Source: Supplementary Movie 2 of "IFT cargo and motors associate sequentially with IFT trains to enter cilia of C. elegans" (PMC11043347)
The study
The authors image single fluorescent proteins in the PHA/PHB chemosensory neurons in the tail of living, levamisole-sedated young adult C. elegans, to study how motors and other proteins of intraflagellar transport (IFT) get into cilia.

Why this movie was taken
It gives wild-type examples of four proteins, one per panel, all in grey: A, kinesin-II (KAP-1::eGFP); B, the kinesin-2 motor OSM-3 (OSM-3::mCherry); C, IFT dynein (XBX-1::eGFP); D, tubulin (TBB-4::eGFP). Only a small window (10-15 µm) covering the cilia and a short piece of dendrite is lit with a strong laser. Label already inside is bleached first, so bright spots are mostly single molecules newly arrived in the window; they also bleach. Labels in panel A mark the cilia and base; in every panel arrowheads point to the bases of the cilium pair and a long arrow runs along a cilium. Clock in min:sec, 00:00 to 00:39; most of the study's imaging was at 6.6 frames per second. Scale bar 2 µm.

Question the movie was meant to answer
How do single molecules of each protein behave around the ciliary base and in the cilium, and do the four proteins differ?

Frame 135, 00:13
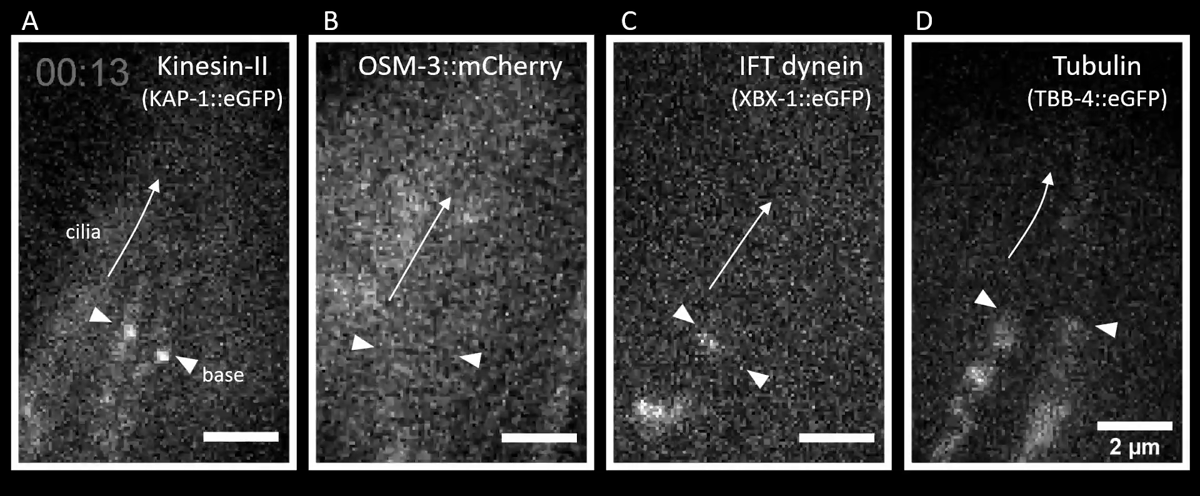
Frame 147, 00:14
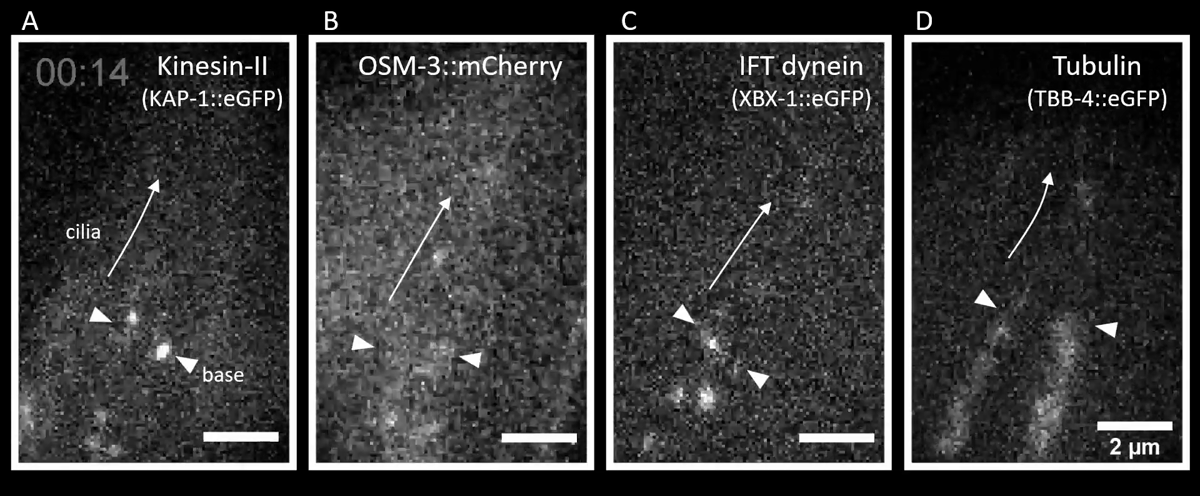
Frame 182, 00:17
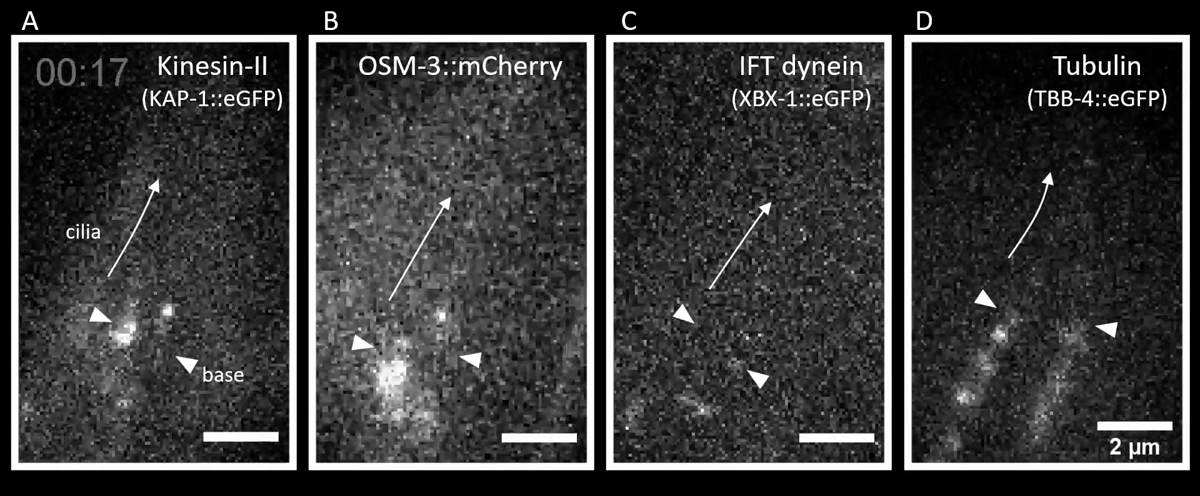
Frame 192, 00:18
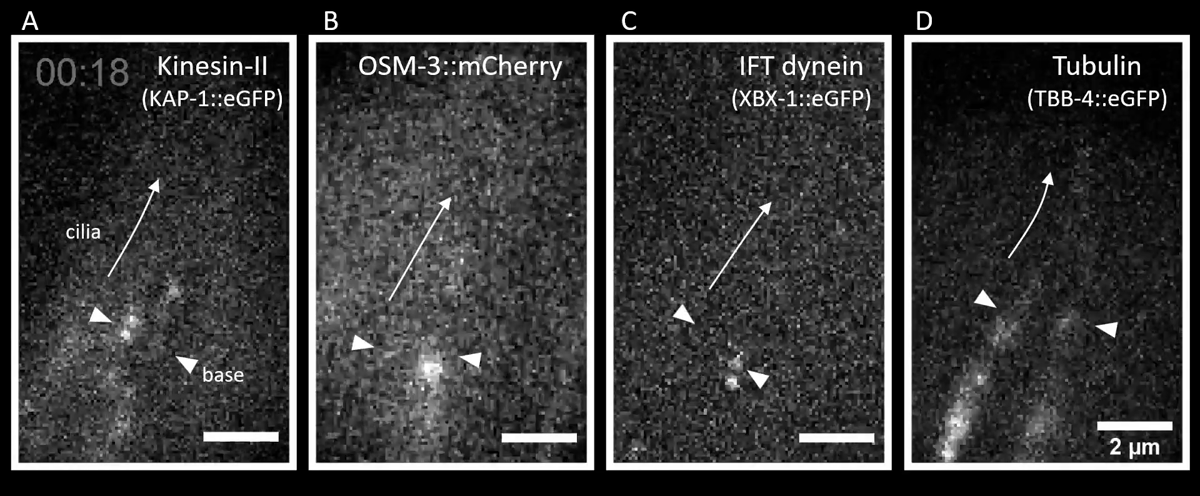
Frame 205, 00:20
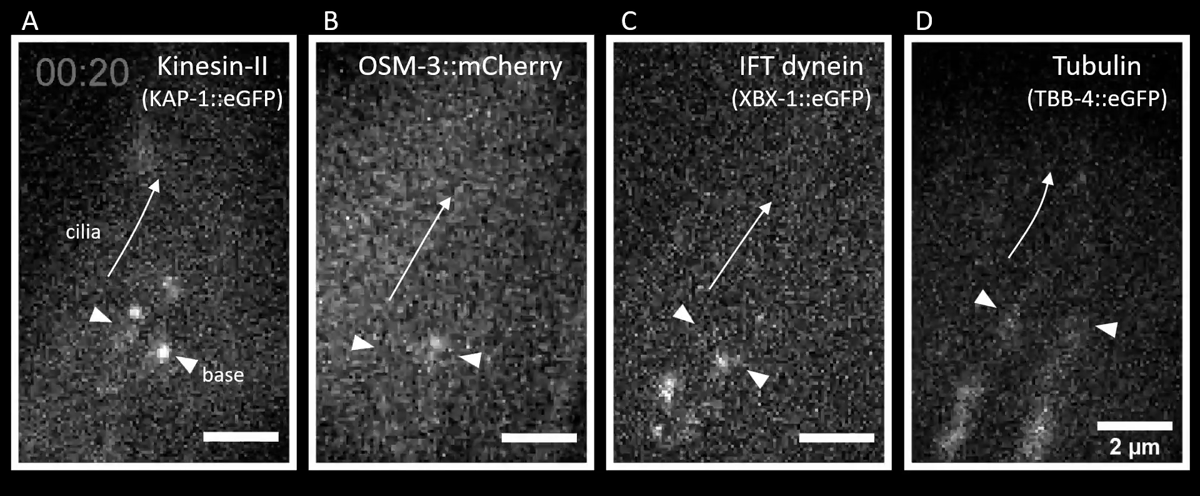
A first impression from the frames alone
Successive dynein molecules dock at nearly the same point of one base. Seen: compact dynein spots at this base at about 00:16 (frame 170), 00:30-00:31 (frames 306-318) and 00:39 (frame 397) sit within roughly 0.2 µm of each other by eye, with empty periods between (e.g. frames 215-227 to 295). OSM-3 in panel B is first seen compact over a wider stretch, from the base to about 1 µm beyond. Inference: dynein may load at one discrete, reused site, whereas OSM-3 may be captured over a longer zone, giving the proteins different places of joining trains. The comparison is across animals and has no base marker.

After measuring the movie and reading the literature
Dynein docks in a narrow band at base
At the base of one cilium, nine single dynein motors in turn stopped at nearly the same depth but on either side of the cilium's width, six on one side and three on the other, which the paper already measures in 666 tracks and explains by a hollow ring of docking places.

Dynein must ride into the cilium as cargo, so where it joins a train is what this movie was made to show. The first reader proposed one discrete, reused loading point, and a longer capture zone for OSM-3.

Two things came out against that. First, it is not one point. Of nine paused dynein episodes at this base, six sit on one side of the cilium and three on the opposite side, about 0.34 µm away. Second, the OSM-3 contrast is weak in this movie taken alone. Raw track starts differ clearly (11 of 21 OSM-3 starts beyond 300 nm, 1 of 17 for dynein), but after dropping tracks that were probably re-found, only 2-3 of 8-13 OSM-3 starts remain there. The direction holds in all 12 settings; significance does not. One of the frames quoted as empty, 215, also holds a spot on the other side, and frames 306-318 include a departure and a later docking.

The recurrence is real. Five tight episodes fall within about 0.1 µm, and between them the site drops to near background. In the one event followed frame by frame, spots move in the periciliary space before one settles at frame 312 and darkens near 321. All nine episodes lie at nearly the same depth: spread 31 nm along the cilium and 169 nm across.

Elsewhere the common depth repeats: paused dyneins beyond 300 nm are 1 of 18 and 0 of 24 at two wild-type bases, and 2 of 22 and 0 of 8 at two kap-1 bases. The thin-and-wide shape is less robust; by plain spread without a window it holds at two of these four bases.

A ring of capture places seen from the side explains this. A uniform ring often gives such clustering, and successive molecules did not return to the same side more than chance at any of five bases, though with 6-27 events per base a weak preference could be missed. Which structure forms the ring is not visible: no base marker and no drift fiducial.

The source paper already has it. It states that dynein attaches in a very narrow region, plots 666 dynein docks at 112±8 nm and 419 OSM-3 docks at 334±39 nm, and maps static dynein as two lobes of a hollow cylinder. Supplementary Fig. 4g even shows two successive dyneins at one depth of one base. Nine discrete IFT docking sites are known from fixed Tetrahymena.

Verdict: the spot is real, the narrow depth is published, and the single reused point is not supported. Only side preference within a cilium stays open.

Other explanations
1. One privileged point or sector reused within this cilium: about 8%. For: 6 of 9 on one side, 5 of them within about 80 nm across. Against: 3 of 9 on the other side; a uniform ring of 150-250 nm radius gives 6 of 9 within 130 nm in 11-40% of simulations, though 6 within 100 nm at 250 nm radius is only 5% (cluster chosen after seeing it, so not a formal test); successive docks no closer than shuffled at 5 of 5 bases (p=0.17-0.82; weak power at n=6-27). Cannot be excluded.
2. One blinking molecule for the series: about 2%. Against: gaps of seconds, sides alternate, f309-312 arrival, bleach time 1.8 s. Flicker inside f102-123 and f379-392 may be blinking.
3. Persistent speck: under 1%.
4. Drift making the two sides: about 1%. Against: sides alternate, no time trend (rho -0.32, p=0.41). 
5. OSM-3 spread is only noise and broken tracks: in my data not ruled out; the authors' curated 419 tracks show the spread.

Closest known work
PMC11043347 (source, opened): nearest; same axial confinement, OSM-3 contrast and two-lobed map, with 666 and 419 tracks. Left as new: only the question of side reuse within a cilium, for which I found no evidence.
PMC11970479 (opened, passages): same method; IFT-B 98±28 nm, BBSome 185±23 nm, bimodal across; other proteins.
PMC8041816 (opened, passages): fixed Tetrahymena, IFT proteins at nine discrete docking sites; static, no dynein docking in worms.
PMC5451262 (opened, passages): Chlamydomonas FRAP, trains queue and load in order; suggests dynein loads shortly before departure, unlike the long pauses in worms.
PMC5331336 (opened, passages): earlier single worm dyneins, diffusion at the base; no docking map seen.

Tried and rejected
Persistent speck; duplicated frames (none); drift as cause of two sides (no trend); successive docks sharing a side (0 of 5 bases); single point (3 of 9 on the other side). My own first claim of a secure OSM-3/dynein difference was weakened when re-found tracks were excluded, and my first claim that the thin-and-wide shape holds at every base tested was withdrawn without the ±220 nm window. kap-1 dynein as contrast: 2 of 30 paused tracks beyond 300 nm, too few to test the paper's deeper docking.

